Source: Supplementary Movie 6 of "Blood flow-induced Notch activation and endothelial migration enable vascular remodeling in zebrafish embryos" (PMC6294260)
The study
The authors study how blood flow affects endothelial cells, the cells lining blood vessels, during remodelling of trunk vessels in zebrafish embryos. They complement the embryo work with cultured human endothelial cells exposed to controlled flow in microfluidic perfusion chambers.

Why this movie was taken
It is part of the in vitro tests of how endothelial cells respond to shear flow. Confluent human umbilical venous endothelial cells (HUVECs) are filmed by phase contrast, with no fluorescent marker. Two panels are stacked: the upper cells are under a shear stress of 0.23 dyn/cm2, the lower under 14.5 dyn/cm2. Flow runs from left to right in both, as the white arrow shows. Images were acquired every 10 min; the printed clock runs from 0 to about 900 min. Some frames in the file are repeats. The movie legend gives the scale bar as 50 µm, but the matching figure says 100 µm, so scale is uncertain.

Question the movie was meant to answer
Does the level of shear stress affect the movement of HUVECs in a confluent layer, and if so, how and when?

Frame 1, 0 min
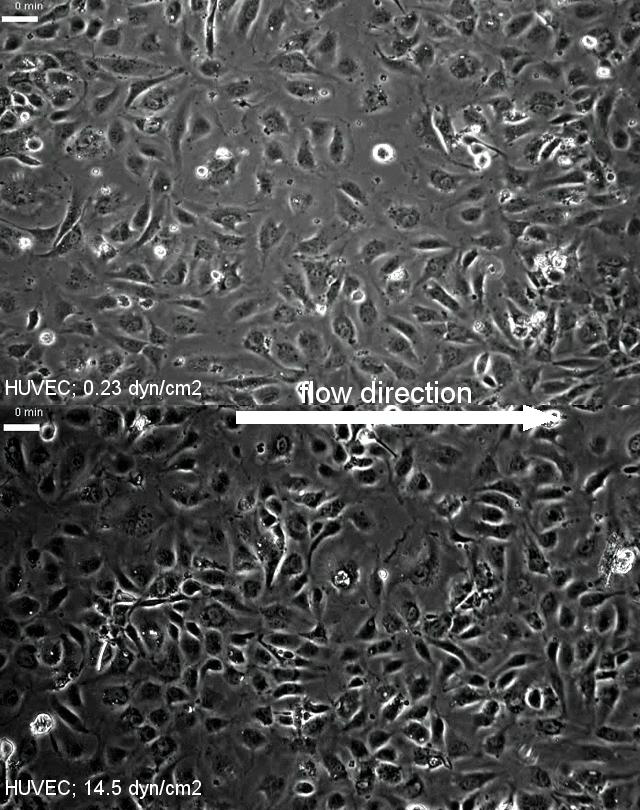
These endothelial cells form a single sheet like the inner lining of a vein, gripping the matrix below through integrin adhesions and each other through VE-cadherin junctions. From other work, endothelial cells sense the drag of fluid through junctional complexes (PECAM-1, VE-cadherin, VEGF receptors), ion channels and the glycocalyx, and pass it to Rho-family GTPases and actin, which can reset polarity, shape and crawling direction. Because neighbours are coupled, a cell can move only by exchanging places or pulling others along. The experiment asks whether drag changes that movement, comparing a very weak load with one about 60 times stronger, within the range typical of arteries.

At time zero neither layer shows an imprint of flow. Spindle-shaped, polygonal and broadly spread cells lie side by side with their long axes in mixed directions, apart from small local groups that share an orientation. Both sheets look essentially continuous, the areas between cell bodies probably being thin, spread cytoplasm, though phase contrast shows those borders poorly. Scattered rounded, refractile cells are probably dividing, dying or loosely attached. Packing is uneven, and the high-shear layer has more crowded patches, a starting difference that could itself affect motility. A single frame cannot show migration.

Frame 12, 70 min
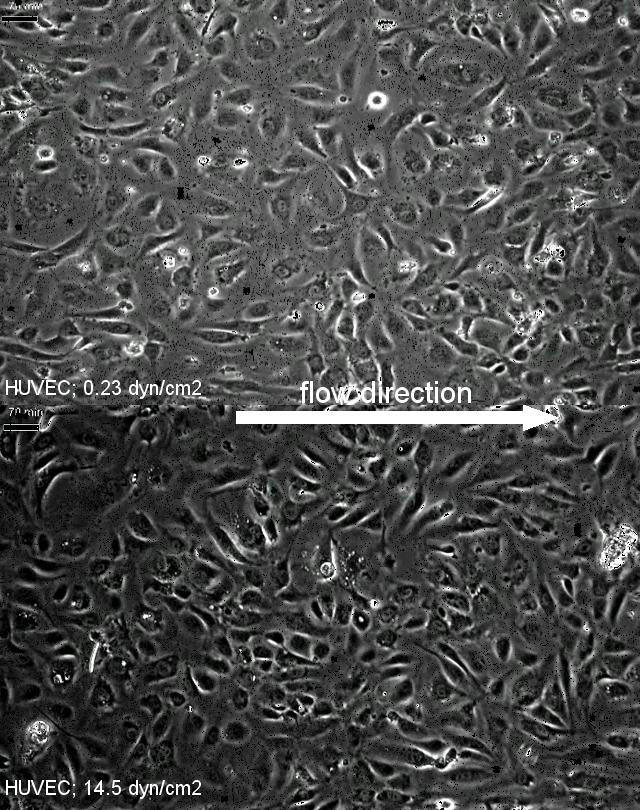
Both endothelial layers are already rearranging, so confluence has not locked the cells in place. Spindle and polygonal cells change shape, turn and trade neighbours within tens of minutes, while clumps stuck to each layer stay almost where they were, so this is crawling rather than a shift of the whole field. To slide past one another without opening obvious gaps, the cells are probably extending lamellipodia under their neighbours while remaking VE-cadherin junctions.

Under high shear, some compact cells have become longer spindles, and a group downstream of the middle now fans out in several directions. The weakly sheared cells also stretch and regroup, so elongation alone cannot be credited to strong flow. Neither sheet shows a clear common heading or alignment with the flow. In other endothelial studies, shear signals to Rac and Rho within minutes, but alignment takes many hours; any early signalling here has not yet become visible directed migration. The fine dark specks are video errors, not vacuoles.

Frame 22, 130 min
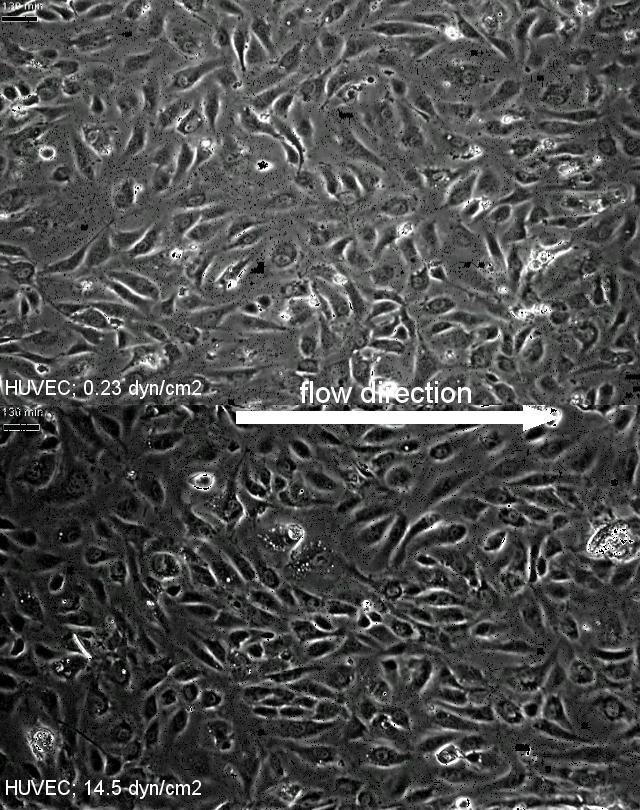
The strongly sheared endothelial cells are beginning to share an axis and, faintly, a heading. Through the crowded middle of that layer, compact cells with mixed orientations have become spindles lying along the flow or slightly oblique to it; outside this band, orientations stay mixed. Shear-induced actin remodelling probably contributes, but crowded elongated cells also align by contact, so flow is not yet proven as the cause. Axis is not heading, yet the sheet already leans upstream: about half of its trackable regions have moved against the flow and only about 14% with it, by roughly a tenth of a cell length per hour. Specks fixed in the field stay put, so this is not drift of the field, and drag would push cells the other way. One granule-rich cell moves upstream and sideways much faster than this average.

The weakly sheared cells keep reshuffling without a common axis or heading. One rounds up at about 90 min, appears as two bodies by 110 min and flattens again, most likely a mitosis. At least some refractile cells are therefore dividing, and division also loosens neighbour contacts here.

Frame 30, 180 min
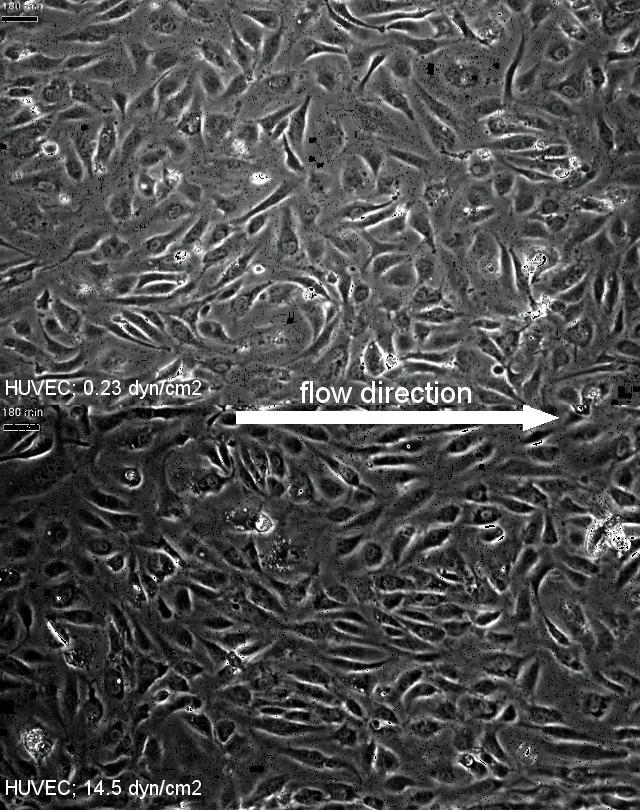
The strongly sheared endothelial cells are extending their shared axis and acquiring a common heading against the flow. Slender spindles along or slightly oblique to the flow fill more of the middle and downstream part of the sheet, while upstream areas remain mixed. Nearly two thirds of trackable regions now move upstream and about a tenth downstream, averaging a sixth of a cell length per hour. Two neighbouring granule-rich cells are faster and more persistent. The heading is thus emerging alongside alignment, as active crawling against drag. In other HUVEC work, the Golgi and microtubule organizing centre gradually come to lie upstream of the nucleus at 7.2 dyn/cm2 or more (PMC3798183), so a similar repolarisation is probably under way.

Strong shear does not stop division: a rounded cell becomes two by 150 min, and the daughters flatten and elongate by 180 min, drifting slightly downstream and sideways.

Under weak shear, movement has no preferred direction. Spindles bend into an arc around a broad, flat cell, and others pack side by side elsewhere. Contact guidance probably orders these groups, so local alignment alone does not require strong flow; the larger flow-parallel region is the more telling difference.

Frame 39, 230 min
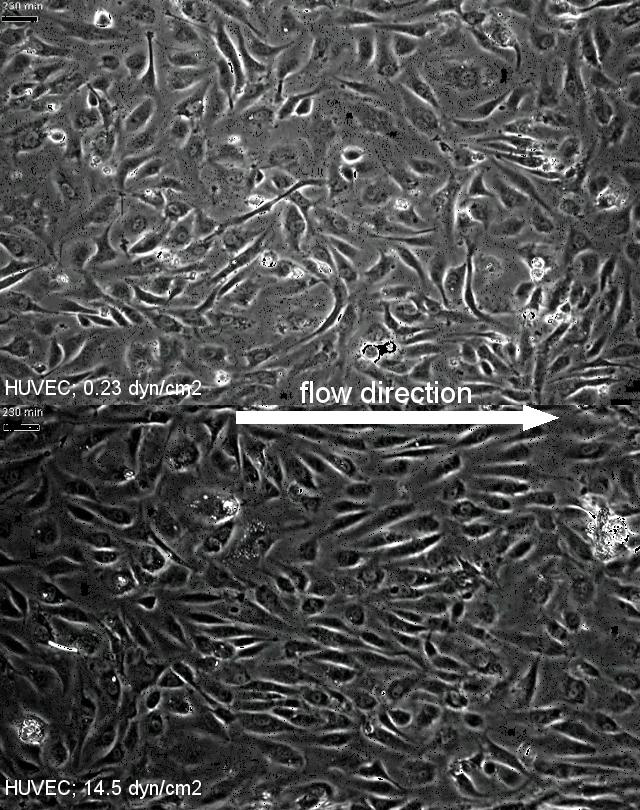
The strongly sheared endothelial cells are spreading both their axis and their upstream heading through more of the sheet. Neighbours downstream of the middle have become slimmer spindles along or slightly oblique to the flow, and similar cells now reach farther upstream, although the upstream edge remains mixed. Nearly two thirds of the sheet's cell outlines lie within 30 degrees of the flow, against just over a third under weak shear. Actin bundles and adhesions are probably being reoriented by shear, with contact between elongated neighbours reinforcing the order.

About two thirds of trackable regions move upstream, by a fifth of a cell length per hour on average. The two granule-rich cells go faster, gaining another half cell length or more. Speeds differ widely within the layer: a rod-like particle turns and slips slightly downstream, and steeply oblique cells travel upstream as well as aligned ones. Facing upstream therefore does not seem to require alignment first.

Under weak shear, one spindle stretches into a long, oblique process and the arc around the broad cell persists, without sheet-wide alignment or heading. A cell rounds up by 190 min and separates into two bodies by 220 to 230 min, probably another mitosis, so the layer remains dynamic without acquiring a flow axis.

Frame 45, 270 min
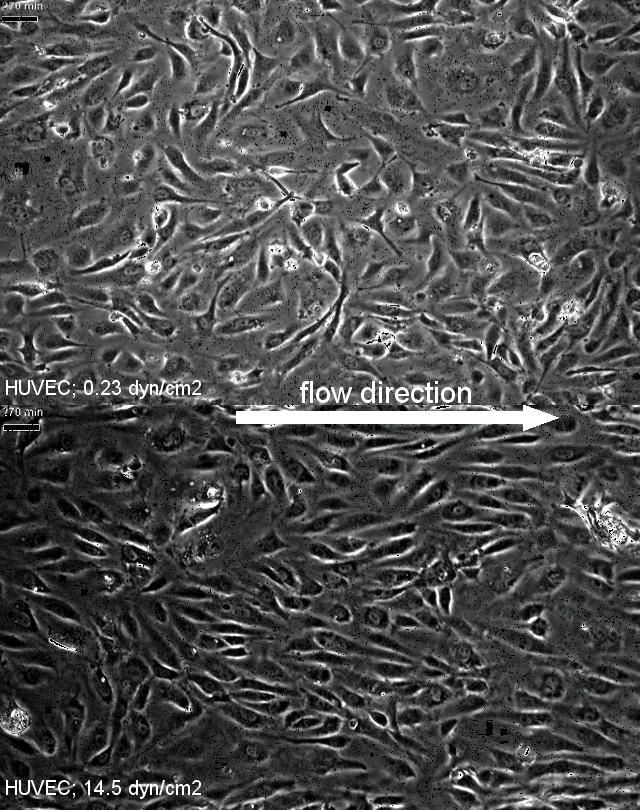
The strongly sheared endothelial cells now surge upstream together. Their average upstream displacement rises from about a fifth to a third of a cell length per hour, and more than four fifths of trackable regions move against the flow. Alignment climbs with it, to nearly three quarters of outlines within 30 degrees of the flow, as oblique spindles reach farther into the mixed upstream area. Cells have probably set a front and rear by now and are turning existing motility into one direction.

Speeds remain unequal. The trailing granule-rich cell moves upstream by about a cell length and draws level with its slower neighbour, so cells must slide past one another while remaking junctions. The clump near the upstream edge, nearly fixed before, also creeps upstream, probably carried by cells beneath it. The downstream clump and the rod hardly advance, and specks fixed in the field do not move, so the whole field is not shifting.

Under weak shear, cells move as much upstream as downstream. They order themselves without regard to flow: the arc packs into a tight bundle, and spindles near the downstream edge stand across the flow, supporting contact guidance. The long oblique process shortens. Two rounded cells flatten again, each probably after dividing.

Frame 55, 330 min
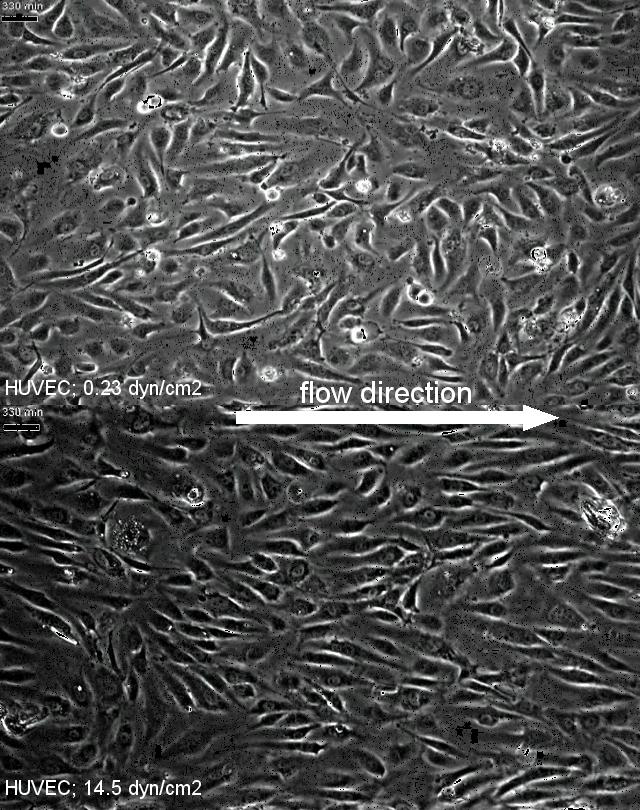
The strongly sheared endothelial cells reach their fastest shared movement against the flow while consolidating their axis. About 85% of trackable regions move upstream, a little over a third of a cell length per hour on average, and nearly four fifths of outlines lie within 30 degrees of the flow. One granule-rich cell travels upstream by more than a cell length, leaving its neighbour well behind, so cells keep their own traction within the moving sheet. The neighbour's refractile mass shrinks to a small body by 300 min, probably as attached material is lost or rearranged. The clump at the upstream edge changes shape, so it is no longer a dependable marker. Flow-parallel spindles extend farther upstream, although cells in the lower upstream part remain oblique or mixed. Even these poorly aligned cells move upstream, at about three quarters of the pace elsewhere.

Under weak shear, order proves reversible and movement stays without direction: the tight arc loosens by 300 min, while a long oblique chain and a small flow-parallel group assemble elsewhere. Neighbour contacts are probably guiding these temporary groups. A cell rounds up by 310 min and appears as two bodies by 330 min, another probable mitosis.

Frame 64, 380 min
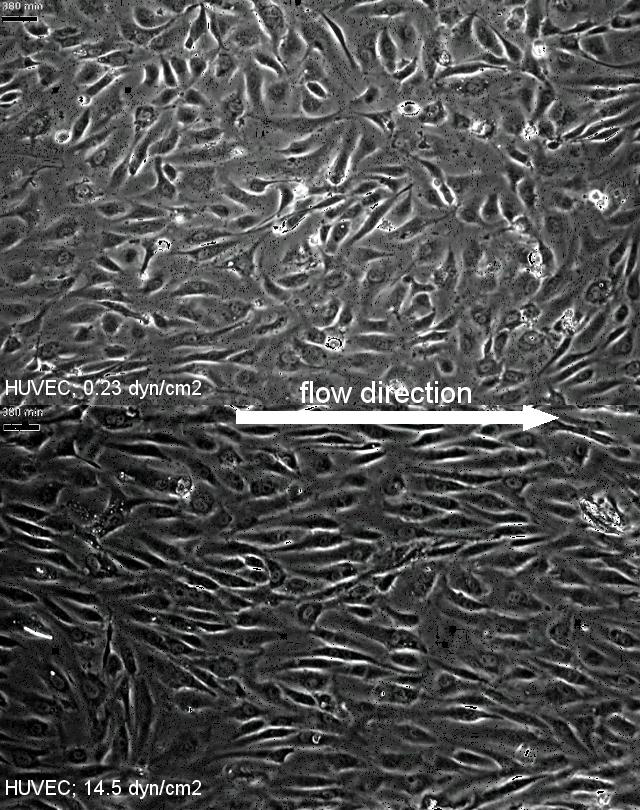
The strongly sheared endothelial cells keep crawling upstream as a sheet, now slightly slower than before, while their alignment approaches its final level. About four fifths of trackable regions move against the flow, near a third of a cell length per hour, and about 85% of outlines lie within 30 degrees of it. The rod-like particle, almost stalled before, joins in and travels upstream by about half a cell length, probably carried by a cell beneath it. The leading granule-rich cell also continues upstream and changes from broad to longer and oblique; its slower neighbour advances only slightly. Unequal speeds within a common heading suggest that each cell pulls on the matrix for itself while junctions couple it to its neighbours. The upstream-edge clump disappears from view, either carried out or detached.

In the middle, a cross-flow cell turns and neighbours join a long oblique seam. In the lower upstream part, however, several spindles still stand across the flow and drift upstream all the same, so upstream movement does not wait for alignment.

Under weak shear, the probable daughters from 330 min flatten, spindles gather into an oblique bundle, and another cell rounds up by 370 min, possibly entering mitosis. No common heading emerges.

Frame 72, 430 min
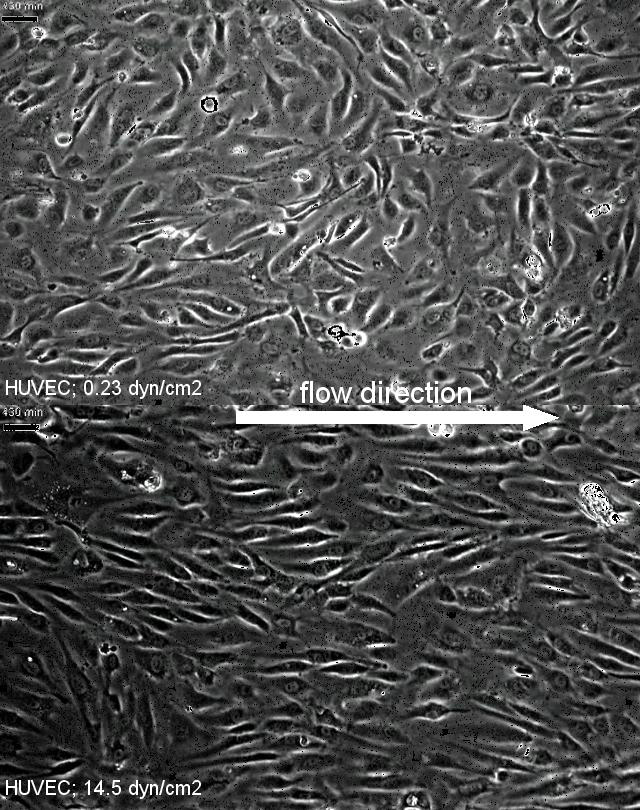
The strongly sheared endothelial cells sustain their shared upstream heading, and a former straggler catches up. The slow granule-rich neighbour advances over half a cell length and stretches out with its refractile material at the downstream end, consistent with a leading front facing upstream. The first migrant continues at a similar or slightly lower pace, and the rod-like particle travels upstream to the edge of view. Across the sheet, about three quarters of trackable regions move upstream and very few downstream, at close to the previous average. Specks fixed in the field stay put, so the cells move and the field does not. Spindles stay flow-aligned through the middle with little further gain in order; the cross-flow pocket in the lower upstream part persists and still creeps upstream.

Under weak shear, cells form a long chain roughly along the flow, but spindles downstream still stand across it, so contact guidance remains likely. One cell rounds up by 410 min and pinches towards two bodies by 430 min, possibly in mitosis; another has rounded up farther away. As many weakly sheared regions move downstream as upstream. In the strongly sheared layer, too, a rounded cell might be dividing.

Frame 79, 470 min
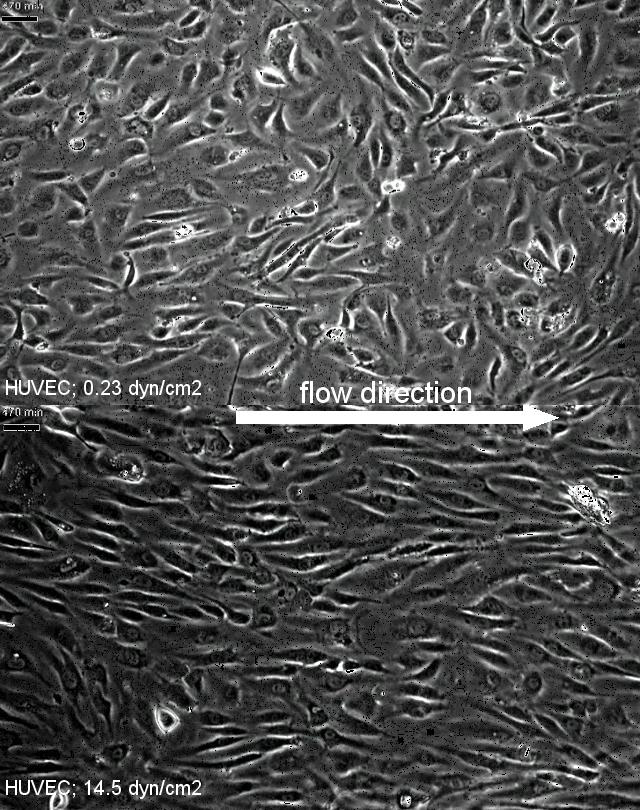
The strongly sheared endothelial cells keep migrating upstream with their alignment near its plateau. About four fifths of trackable regions move against the flow, by roughly a third of a cell length per hour. The leading granule-rich cell advances by most of a cell length, reaching the upstream edge of view, while its neighbour makes roughly half that distance. The downstream clump creeps upstream only slightly, so speeds still differ within one sheet, as expected if each cell generates its own traction and slides past others. Long spindles remain flow-aligned through most of the layer. In the cross-flow pocket, one cell contracts into a bright-rimmed body by 450 to 460 min, perhaps before division or while detaching. The rounded cell seen at 430 min stays rounded, so its division is unconfirmed.

Under weak shear, the long flow-parallel chain breaks up and nearby spindles turn across the flow, again showing transient order. One cell rounds up by 460 min and forms two bodies by 470 min, probably mitosis. The earlier pinching pair leaves a persistent refractile body, so part of it was probably attached material.

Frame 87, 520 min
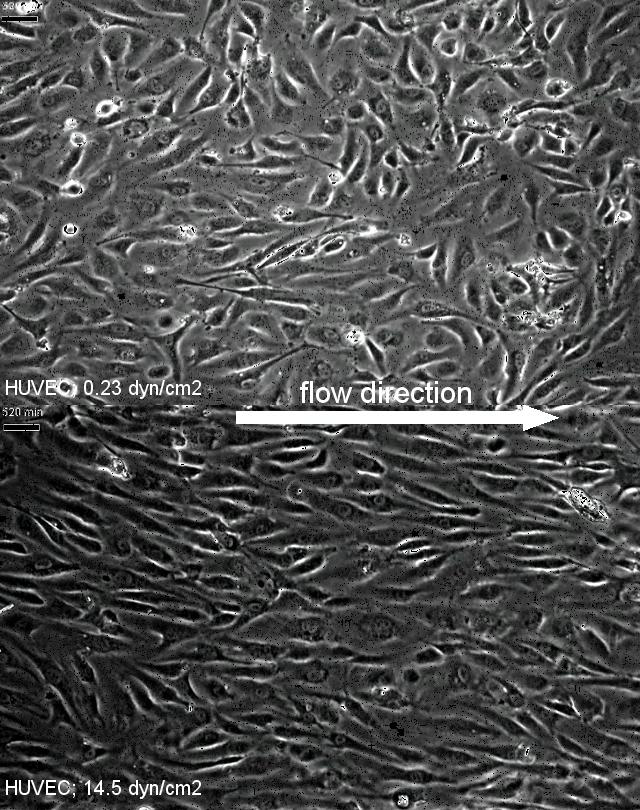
The strongly sheared endothelial sheet is completing a division while keeping its flow-aligned order and its upstream march. The bright-rimmed cell in the cross-flow pocket splits into two bodies by 480 min and flattens by 500 min, so the contraction left open at 470 min was probably mitotic rounding, not detachment. The daughters probably rebuild adhesions quickly enough to rejoin the sheet under drag. About four fifths of trackable regions still move upstream at an unchanged average, though unevenly: the leading granule-rich cell leaves view, its neighbour compacts and gains only a fraction of a cell length, and a bright-spotted cell advances roughly half a length. Uneven speeds suggest individual traction. Steeply oblique spindles persist in the pocket, so alignment remains incomplete.

Under weak shear, cells again build local order: the central oblique bundle persists and a neighbouring spindle stretches into a long process, while other regions stay disordered. Several cells round up, including two near the upstream edge by 510 min, possibly entering mitosis. Remodelling and turnover are therefore vigorous, but no shared heading emerges.

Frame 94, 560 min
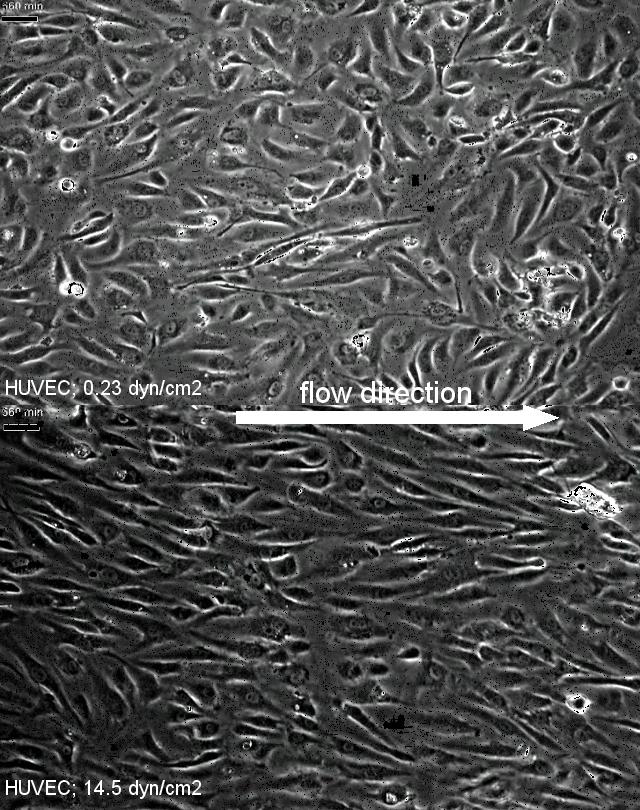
The strongly sheared endothelial cells keep crawling upstream within a sheet whose axis is now largely established. About four fifths of trackable regions move against the flow, close to a third of a cell length per hour, and a bright-spotted cell in the middle gains a little under half a cell length by 560 min. Specks fixed in the field stay put beneath this traffic. Strong shear has probably set polarity as well as shape. The shared axis settles about 10 degrees off the printed arrow, and the average heading is off it by about the same angle, so cells appear to travel along their own long axes. In the lower upstream pocket, spindles are steeply oblique but beginning to turn. Farther downstream a cell rounds up by 530 min and becomes smaller and brighter by 550 min; this could be mitotic rounding or loss of adhesion.

Under weak shear, one rounded cell becomes two parallel, spreading daughters by 550 to 560 min, and another rounds up by 540 min. Nearby, a three-armed cell retracts its processes, while the central oblique bundle closes into a tighter, longer cord. Spindles downstream still stand across the flow, so order remains local, probably imposed by neighbours.

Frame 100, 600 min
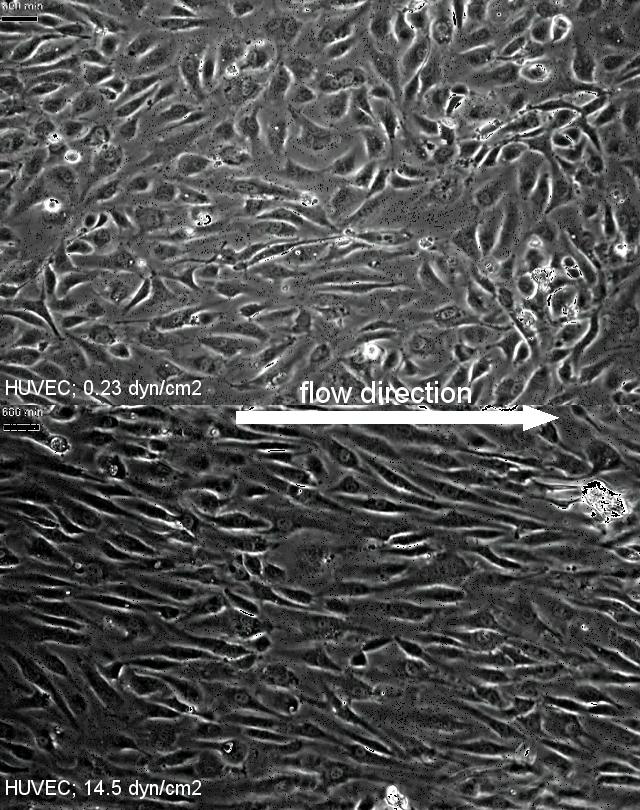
The strongly sheared endothelial cells keep moving upstream at unequal speeds while the last large cross-flow group swings into line. In the lower upstream pocket, spindles that stood across the flow have become oblique, at a shallower angle than before, although some steep ones remain. Across the sheet, order is at its highest so far, with nearly nine tenths of outlines within 30 degrees of the flow. About four fifths of trackable regions move upstream, and the remaining granule-rich cell gains roughly half a cell length and becomes more compact. The downstream clump, by contrast, changes shape and shifts slightly with the flow, as drag would push a loosely held body. This fits individual traction against drag, not drift of the field. The bright rounded cell left open at 560 min looks double at 570 min and is no longer refractile by 580 min, which favours division, though detachment remains possible.

Under weak shear, the central cord shortens and loosens, and the three-armed cell stretches again before losing its long process by 600 min: protrusion without lasting polarity. Two rounded cells become paired bodies by 580 and 590 min and spread side by side, probably mitoses. Turnover and reshuffling continue without a shared heading.

